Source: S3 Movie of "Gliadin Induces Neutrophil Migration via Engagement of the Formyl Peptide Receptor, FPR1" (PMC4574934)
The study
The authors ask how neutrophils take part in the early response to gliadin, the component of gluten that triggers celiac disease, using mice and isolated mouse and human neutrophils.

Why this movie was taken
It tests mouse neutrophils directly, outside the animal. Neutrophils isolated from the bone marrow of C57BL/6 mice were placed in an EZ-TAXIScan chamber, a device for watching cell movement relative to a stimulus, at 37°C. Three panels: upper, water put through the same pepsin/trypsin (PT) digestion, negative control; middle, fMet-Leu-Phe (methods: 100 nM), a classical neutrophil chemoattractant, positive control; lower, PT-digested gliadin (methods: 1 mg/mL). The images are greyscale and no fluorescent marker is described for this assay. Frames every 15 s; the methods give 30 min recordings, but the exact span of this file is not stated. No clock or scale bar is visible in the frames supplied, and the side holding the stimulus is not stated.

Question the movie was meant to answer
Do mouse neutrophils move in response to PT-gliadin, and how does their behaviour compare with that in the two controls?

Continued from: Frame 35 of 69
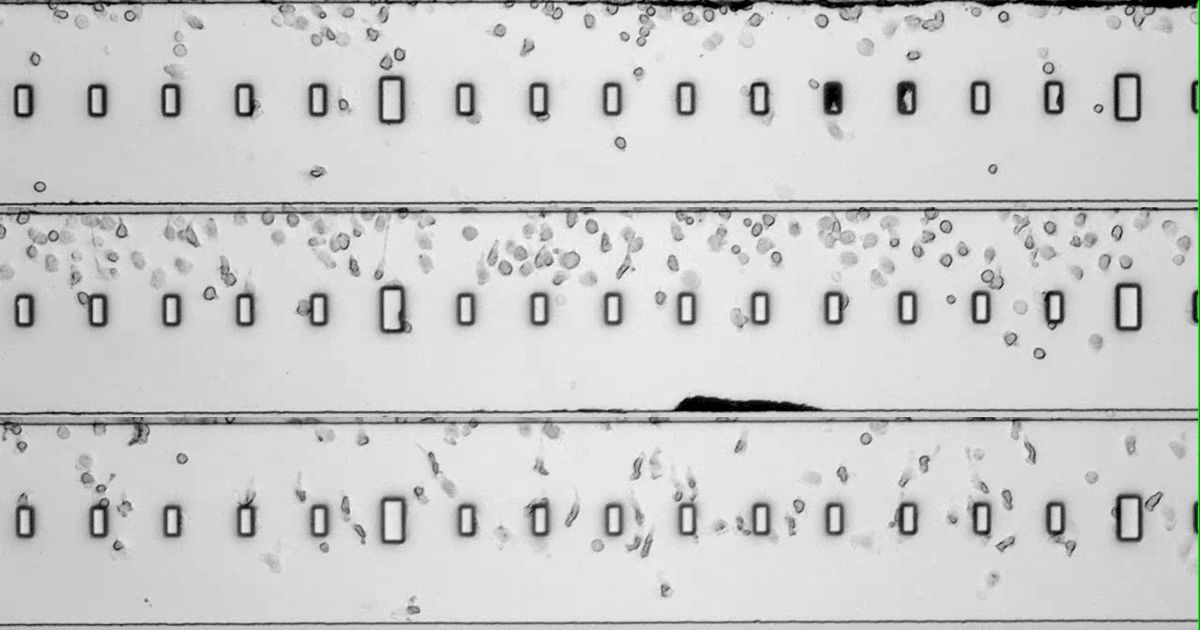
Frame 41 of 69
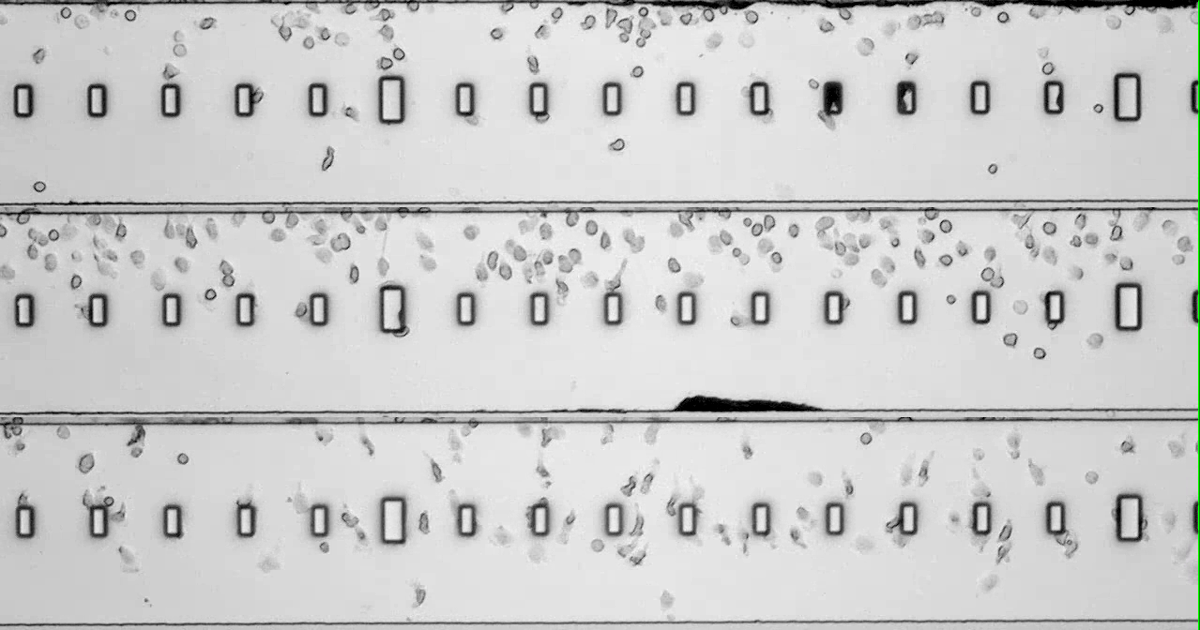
Neutrophils keep travelling inward over these 90 seconds, but the positive control now adds clear progress of its own. With fMet-Leu-Phe, the slender, tapered crawler advances step by step until its front meets a pillar, while its tail stays stretched behind it. A narrow cell also leaves the crowded band and nears another pillar.

In the PT-gliadin channel, one cell crawls about two body lengths into the gap beside the large pillar, and two parallel neighbours advance about one. Other cells emerge from the loading edge, so recruitment continues. Beyond the pillars the pair gains nearly a body length, and so does the second far traveller, which is now close to the far wall. The first cell to reach that wall does the opposite: it lifts off, points its front at the row and starts back. Local attractant may be nearly uniform there, or its receptors may have desensitized; the frames cannot tell.

The outermost water-channel cell elongates and crawls back toward the pillars, as undirected motility would allow. Inward bias is therefore a tendency of the gliadin population, not a rule for every cell, and true gradient sensing remains unproven.

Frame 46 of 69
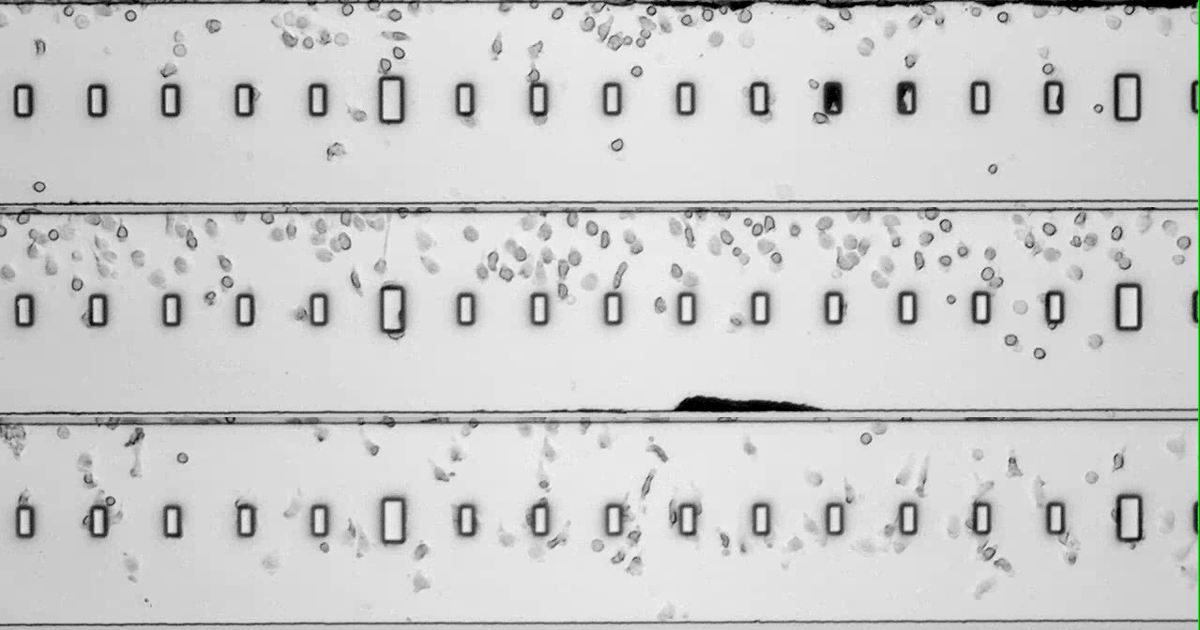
In the PT-gliadin channel, individual neutrophils still carry polarized movement past the pillars. The cell in the gap beside the large pillar advances steadily by one and a half to two body lengths and leaves the row, while another, further along, broadens and moves about a body length beyond it. The second far traveller reaches the far wall and flattens against it. Of two close neighbours, one slides onto a pillar's side as the other elongates in place. Newly emerged cells keep lengthening near the loading edge, but one turns sideways, probably as a competing protrusion redirects it.

With fMet-Leu-Phe, the slender crawler pulls its stretched tail in and becomes a compact rod, while its front loses the pillar instead of passing it. Rear retraction alone therefore does not ensure progress. The long-tailed cell remains tethered.

A few water-channel cells also taper toward the pillars, and the outer crawler flattens. The first gliadin cell to reach the wall continues about a body length back toward the row, an exception among neighbours that mostly advance. So far, gliadin cells in the sparse space past the pillars step outward far more often than back, whereas water cells there do both about equally. That favours a directional cue over crowding at the loading edge, but chemotaxis is still unproven.

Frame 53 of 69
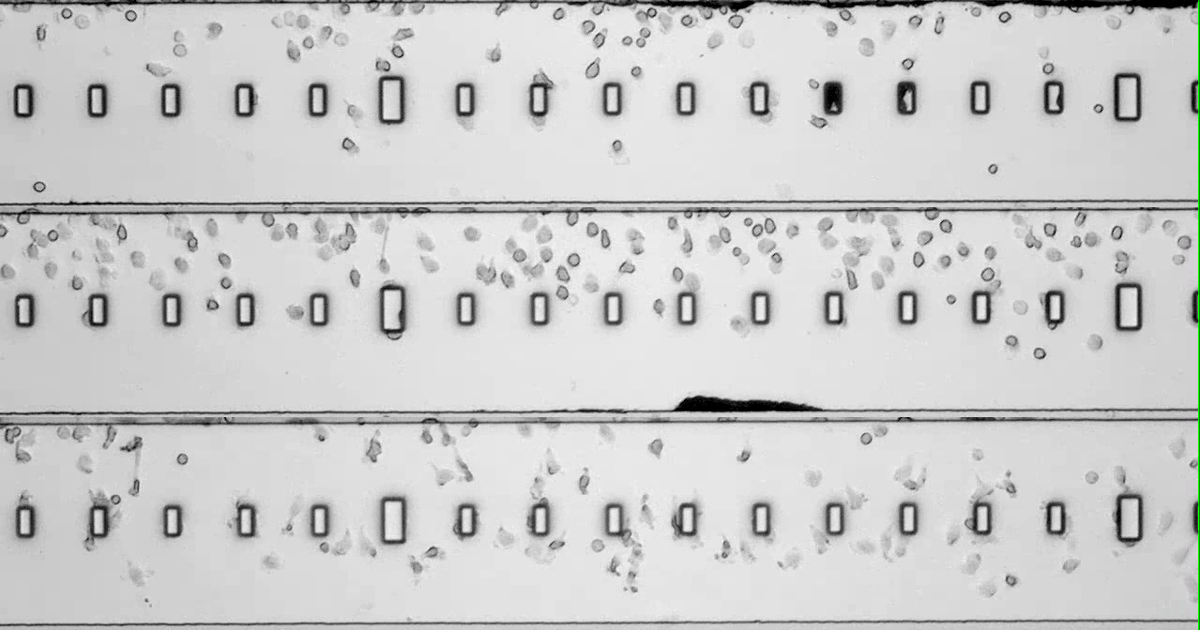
The gliadin channel is still recruiting neutrophils from the loading edge, and these newcomers now travel straighter than some of the cells ahead of them. One that leaves the edge keeps an elongated body and advances about two body lengths toward the pillars without turning. A rod-shaped cell glides more slowly toward the small group at a pillar, where several cells beyond it become lined up in a file. That could be a shared path, contact between cells or LTB4 relay; the frames cannot separate these.

Persistence is not universal: a nearby elongated cell rounds up and edges back toward the loading edge. Beyond the row, one cell gains more than a body length toward the far wall and another, pressed against that wall, fades from view, perhaps leaving the field. The cell that had turned back from the wall instead keeps returning toward the pillars.

With fMet-Leu-Phe, the former slender crawler shortens and retreats slightly, the long-tailed cell stays tethered, and the cells past the pillars hardly move. One water-channel cell shifts sideways beyond the row and another reaches a pillar, but most stay put. Gliadin's stronger motility is therefore sustained, while gradient sensing remains unproven.

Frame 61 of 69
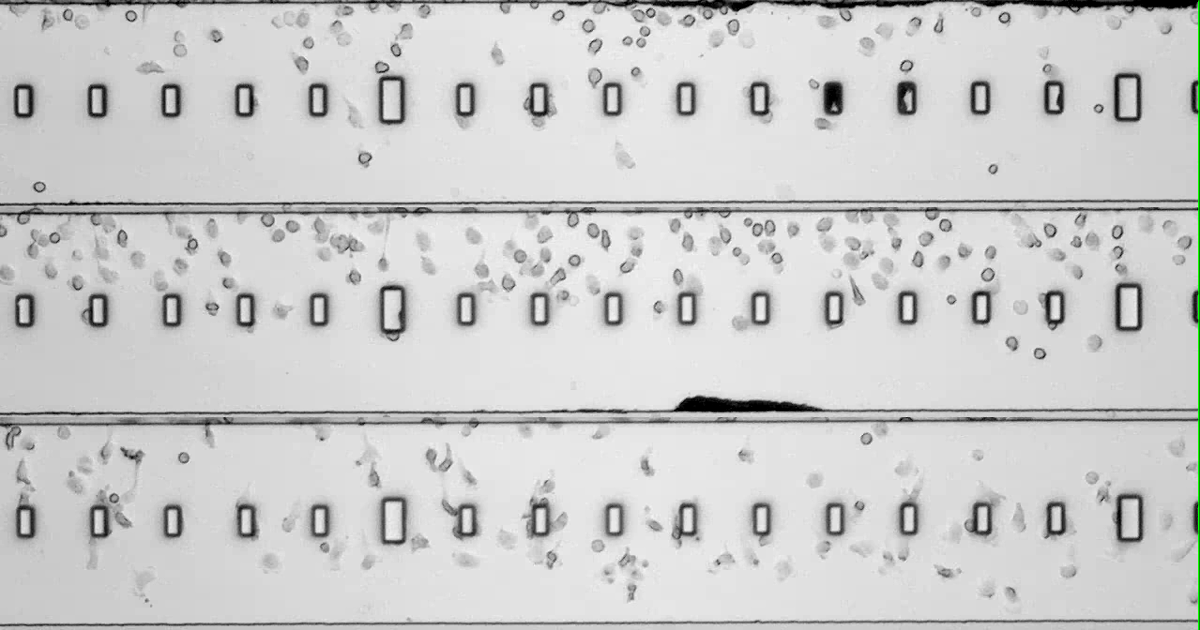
PT-gliadin keeps neutrophils moving inward in succession, and several now converge on pillars. Two tapered cells, one of them gathered from a fan-like spread, travel to a pillar and come together beside it. Behind them, a pair leaves the loading edge side by side and advances about a body length, with rounded fronts and trailing tails. At the next pillar, an elongated cell curves sideways to join cells already there. Following over such distances could reflect LTB4 relay, but a shared cue or contact guidance and adhesion at the pillars could also produce it. The sideways approach is not what a simple gradient predicts. Beyond the row, the cell that left the far wall completes its return to the large pillar and spreads there, while most others edge slowly outward or along the channel.

With fMet-Leu-Phe, one cell becomes a slender cone and makes a short advance, while the long-tailed cell stays tethered and most remain behind the row. In water, one rounded cell beyond the row crawls more than a body length, obliquely outward, and another flattens and drifts the same way, so background motility is not fading. Gliadin still has the larger moving fraction, but gains beyond its pillars are small in this interval and gradient sensing remains unproven.

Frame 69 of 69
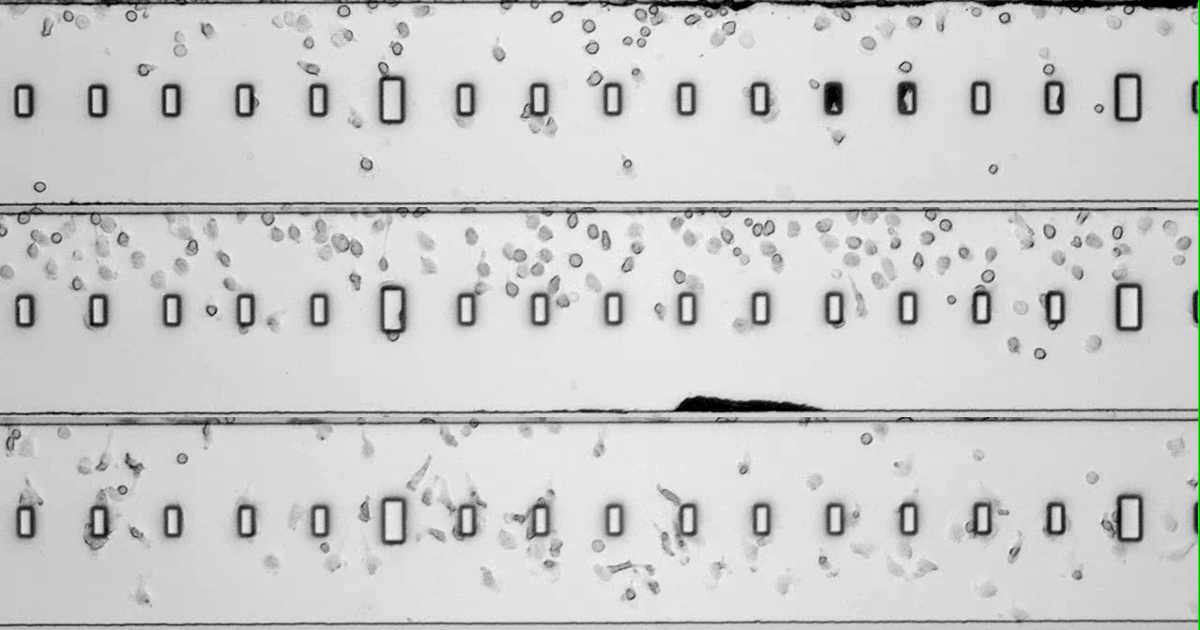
The PT-gliadin neutrophils are still actively crawling at the end. The pair that left the loading edge stretches into long bodies and travels, still side by side, toward cells gathered near a pillar. A third cell lengthens and runs obliquely to the next pillar, and a newcomer edges off the loading side. Beyond the row the cells are mixed: some stretch along the channel, but another reaches the far wall and a tapered one clears a gap and advances more than a body length toward it. Outward travel therefore continues there in a few cells.

With fMet-Leu-Phe, one flat cell slides sideways to a pillar, the slender cone spreads and stalls, and the long-tailed cell never frees itself. In water, a flattened cell beyond the row rounds up, and one slips round a pillar to its far side.

PT-gliadin thus evokes the strongest crossing here. fMet-Leu-Phe is a very low-affinity agonist for mouse Fpr1 [PMC5132201], and another mouse bone-marrow study used 3 µM in this chamber [PMC3115979], so 100 nM may be a modest positive control. The digested-water control argues against the enzymes alone, but without a uniform-gliadin comparison, chemotaxis and stimulated random crawling remain unseparated.

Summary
Neutrophils crawl by pushing out an actin-rich front, gripping the surface and contracting the rear; receptor signals can start this cycle and steer it. Those molecules are known from other work and are unlabelled here. At 0 min most cells lie along one edge, probably the loading side, and several gliadin cells are already elongated. By about 4 min (frame 16), neutrophils in both stimulated channels polarize and crawl inward one by one. By 6.5 min (frame 27), gliadin cells spread through the space before the pillars and the first has reached the far wall. By about 11 min (frame 46), many are among or just past the pillars, a second has reached the wall and others keep leaving the edge. At 17 min (frame 69), gliadin cells form a loose band around and beyond the row, with a third at the wall. The fMet-Leu-Phe population loosens and reshapes but mostly stays behind the pillars; its few crossers soon stop. In water, most cells stay near the edge and a few wander across.

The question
Mouse neutrophils do move in response to PT-gliadin. Cells fully past the pillars rise from about two round, immobile ones at the start to more than 20 at the end, against fewer than ten in each control, although gliadin starts with no more cells than water and far fewer than fMet-Leu-Phe. The movie answers the question partly: stimulated motility with net inward bias is clear, but chemotaxis is not proven. Crowding at the edge could spread cells inward near the start, yet gliadin cells in the sparse space beyond the pillars still step outward far more often than back, most clearly up to frame 46, which favours a directional cue. Against this, persistent random crawlers would also carry on outward, the stimulus side is unstated and there is no uniform-gliadin condition. It is one recording per condition. The positive control crosses no more than water, so it cannot rank gliadin against a full fMet-Leu-Phe response; in the companion CXCR3-deficient recording many fMet-Leu-Phe cells do cross.

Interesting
1. The first gliadin cell to reach the far wall spreads along it, then reverses and crawls back to the large pillar (about frames 35 to 57), while others keep heading out. The gradient may be flat at the wall, or receptors may have desensitized. The reversal is clear, its cause uncertain. Image a fluorescent tracer of similar size, track turning angles and vary the dose.

2. Gliadin cells gather at certain pillars and travel in pairs or files (after frame 46). LTB4 released by chemotaxing neutrophils can recruit followers [PMC8262914], but shared cues or adhesion fit too; confidence is low. Compare BLT1-deficient cells or an LTB4-synthesis blocker, and test whether clustering exceeds chance.

3. One fMet-Leu-Phe cell beside the large pillar stays tethered by a long tail from about frame 9 to the end, whereas at least one gliadin cell released its tail within a minute (frames 31 to 35). The stimuli may differ in how well they couple protrusion to rear release, but these are single cells and a wider difference in elongation is only an impression; confidence is low. Score elongation and rear-release time across fMet-Leu-Phe doses, with integrin or ROCK inhibitors.

